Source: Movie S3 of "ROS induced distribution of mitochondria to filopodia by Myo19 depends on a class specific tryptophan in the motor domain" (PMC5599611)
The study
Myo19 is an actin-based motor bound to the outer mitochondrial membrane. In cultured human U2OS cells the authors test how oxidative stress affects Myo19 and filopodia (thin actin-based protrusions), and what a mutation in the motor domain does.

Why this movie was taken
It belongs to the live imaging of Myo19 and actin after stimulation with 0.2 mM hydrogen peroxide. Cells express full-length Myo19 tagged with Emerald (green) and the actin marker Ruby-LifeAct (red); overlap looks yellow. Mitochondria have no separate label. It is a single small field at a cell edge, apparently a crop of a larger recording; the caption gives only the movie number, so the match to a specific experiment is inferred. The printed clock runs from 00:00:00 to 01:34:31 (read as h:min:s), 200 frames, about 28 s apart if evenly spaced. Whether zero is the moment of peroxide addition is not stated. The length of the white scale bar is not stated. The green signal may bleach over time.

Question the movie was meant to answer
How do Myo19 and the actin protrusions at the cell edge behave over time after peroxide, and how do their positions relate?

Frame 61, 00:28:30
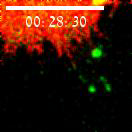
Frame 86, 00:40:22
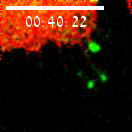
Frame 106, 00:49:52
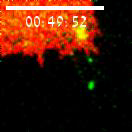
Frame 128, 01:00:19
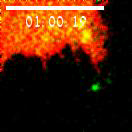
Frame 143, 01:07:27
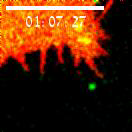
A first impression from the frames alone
Compact Myo19 dot is left outside for over an hour: possible mitochondrial expulsion on a retraction fibre. Seen in frames: two dots left on thin strands as the margin withdrew become one by 22:48, and this dot stays outside, compact and usually without clear LifeAct, to the end. It remains visible while nearby Myo19 dots are taken back, and it does not follow the actin arm that touches it at 01:21:13. Established knowledge: later work on mitocytosis describes stressed cells shedding damaged mitochondria in migrasomes that form on retraction fibres, with Myo19 implicated in holding mitochondria at cortical actin. Inference: the dot could be such a shed or migrasome-held mitochondrial fragment. This would make Myo19 in peripheral processes partly a disposal signature under oxidative stress, not only a filopodial motor.

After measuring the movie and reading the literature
Motor cluster stays parked outside the cell
In one film of peroxide-treated human cells, a small cluster of the mitochondrial motor Myo19 stays outside the retreating cell edge for about 70 minutes, but nothing in the film shows that it is a mitochondrion or that the cell expelled it, and five of seven such clusters that were followed end up on an actin protrusion.

The decisive tests cannot be run here: there is no mitochondrial or membrane marker, no bleaching, no untreated or mutant film. What follows concerns one dot in one recording; the other two movies are the parent field and another crop of it.

When a cell edge withdraws, thin threads can stay stuck to the glass. Several here carry Myo19. The question is whether one dot that stays outside is an expelled mitochondrion.

What is seen holds up. Two dots on strands merge near frame 49, and the merged dot is tracked to the end, about 72 min. Its jitter is image drift; relative to a neighbouring dot it shifts about 0.3 um. Its weak red is a constant fraction of green, so LifeAct is not shown in it. A red protrusion overlaps it for one frame and it does not follow. One correction: the dots stood beyond the edge from frame 1.

What it means cannot be decided. The strand test went against continuity for part of the film: excess green was 7.70 +/- 1.33 in frames 81-103, 0.10 +/- 0.50 in 126-140 and 3.58 +/- 0.95 in 141-168, while a neighbour's strand gave 16.16 +/- 1.81 in 126-140. A break is possible, and so is a thread too faint for compressed video.

Other bodies are the best guide. Of seven that start at the cell edge, five end on or are met by actin, one disappears, and the last is the focal dot (scored by eye). Two more are free particles. One hops about, sticks to the glass near frame 133 and then looks much like the focal dot. So a fixed, green-only, lasting dot is not by itself evidence of shedding, nor even of a filopodial origin; only the focal dot's earlier history on a strand gives that.

I favour a residual filopodial-tip cluster after incomplete return (55%), then a severed tip (20%), shed mitochondrion (12%) and particle or aggregate (12%).

The paper shows this dot to 56:33 in Fig. 3b as retrograde motility and reports 2 of 4 filopodia retracting. Its later fate was not found in the text read. Mitocytosis needing Myo19 is already published (review), with mitochondria and migrasomes identified; peroxide alone reduced migrasomes in one endothelial study. What remains new is small: the last 38 min of one dot. A matrix marker, a tetraspanin and bleaching would settle it.

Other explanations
1. Severed filopodial tip remnant, not specifically mitochondrial, about 20%. For: focal strand excess 0.10 +/- 0.50 in frames 126-140 against 16.16 +/- 1.81 for the neighbour. Against: a weak ridge on the old axis returns at 141-168 (3.58 +/- 0.95); compressed 8-bit video limits detection.
2. Mitochondrion or fragment shed by a migrasome or mitosome (first reader), about 12%. For: starts on a strand beyond a retreating edge, strand lost to view, long stay; Myo19 knock-out reduces mitocytosis (review). Against: no marker; forms by inward motion and merging; 5 of 7 edge-born bodies end attached; in HUVEC peroxide alone reduced migrasomes.
3. Stuck particle, debris or aggregate of tagged protein, about 12%. For: a green-only compact body at top right hops about 30 px between frames, even over the cell, sticks at about frame 133 and stays to frame 200, 46 px from the cell, with similar peak brightness (184-217); a second free body drifts at the left edge. So a lasting, fixed, green-only dot need not come from a filopodium. Against: the focal dot has a continuous history on a strand.
4. Display or tracking artefact, about 1%.

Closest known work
PMC5599611 (source, opened): nearest for the observation; Fig. 3b shows the same dot to 56:33. What is left as new is only its last 38 min and the strand measurement, in one dot.
PMC11157114 (review, opened): nearest for the interpretation; describes Jiao et al. 2021 mitocytosis, with KIF5B and Myo19 moving damaged mitochondria outward, Drp1 fission, and fragments on retraction fibres entering migrasomes; Myo19 loss reduces it. Same: Myo19, strands, stress. Differs: mitochondria and migrasomes identified, other stressors. The original was not opened.
PMC11473597 (migrasome review, opened in passages): mitocytosis and retraction fibres; Myo19 not found there.
PMC13256921 (opened in passages): peroxide in HUVEC shortened retraction fibres and reduced migrasomes.
PMC9065997 (opened in passages): Myo19 moves processively in filopodia.
PMC12270779 (opened): mitocytosis comment, Myo19 not found.
PMC10585809 (abstract only): filopodial-tip vesicles shed by macrophages.

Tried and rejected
S2 and S3 as independent repeats: rejected, crops of S1. Jitter as active motion: rejected, follows drift. Brightness that does not bleach as a sign of detachment: rejected, the attached neighbour also holds. Red in the dot as actin: rejected, fixed fraction of green. My earlier statement that all bodies but the focal dot end attached: withdrawn, one remnant disappears and two free particles never attach. Automatic tracks of upper-left and S2 bodies jumped between objects, and the upper-left brightness values in a check fall on or near the cell (high red), so those bodies were scored by eye only. Drift from phase correlation accumulates error, so late positions use the neighbour dot.

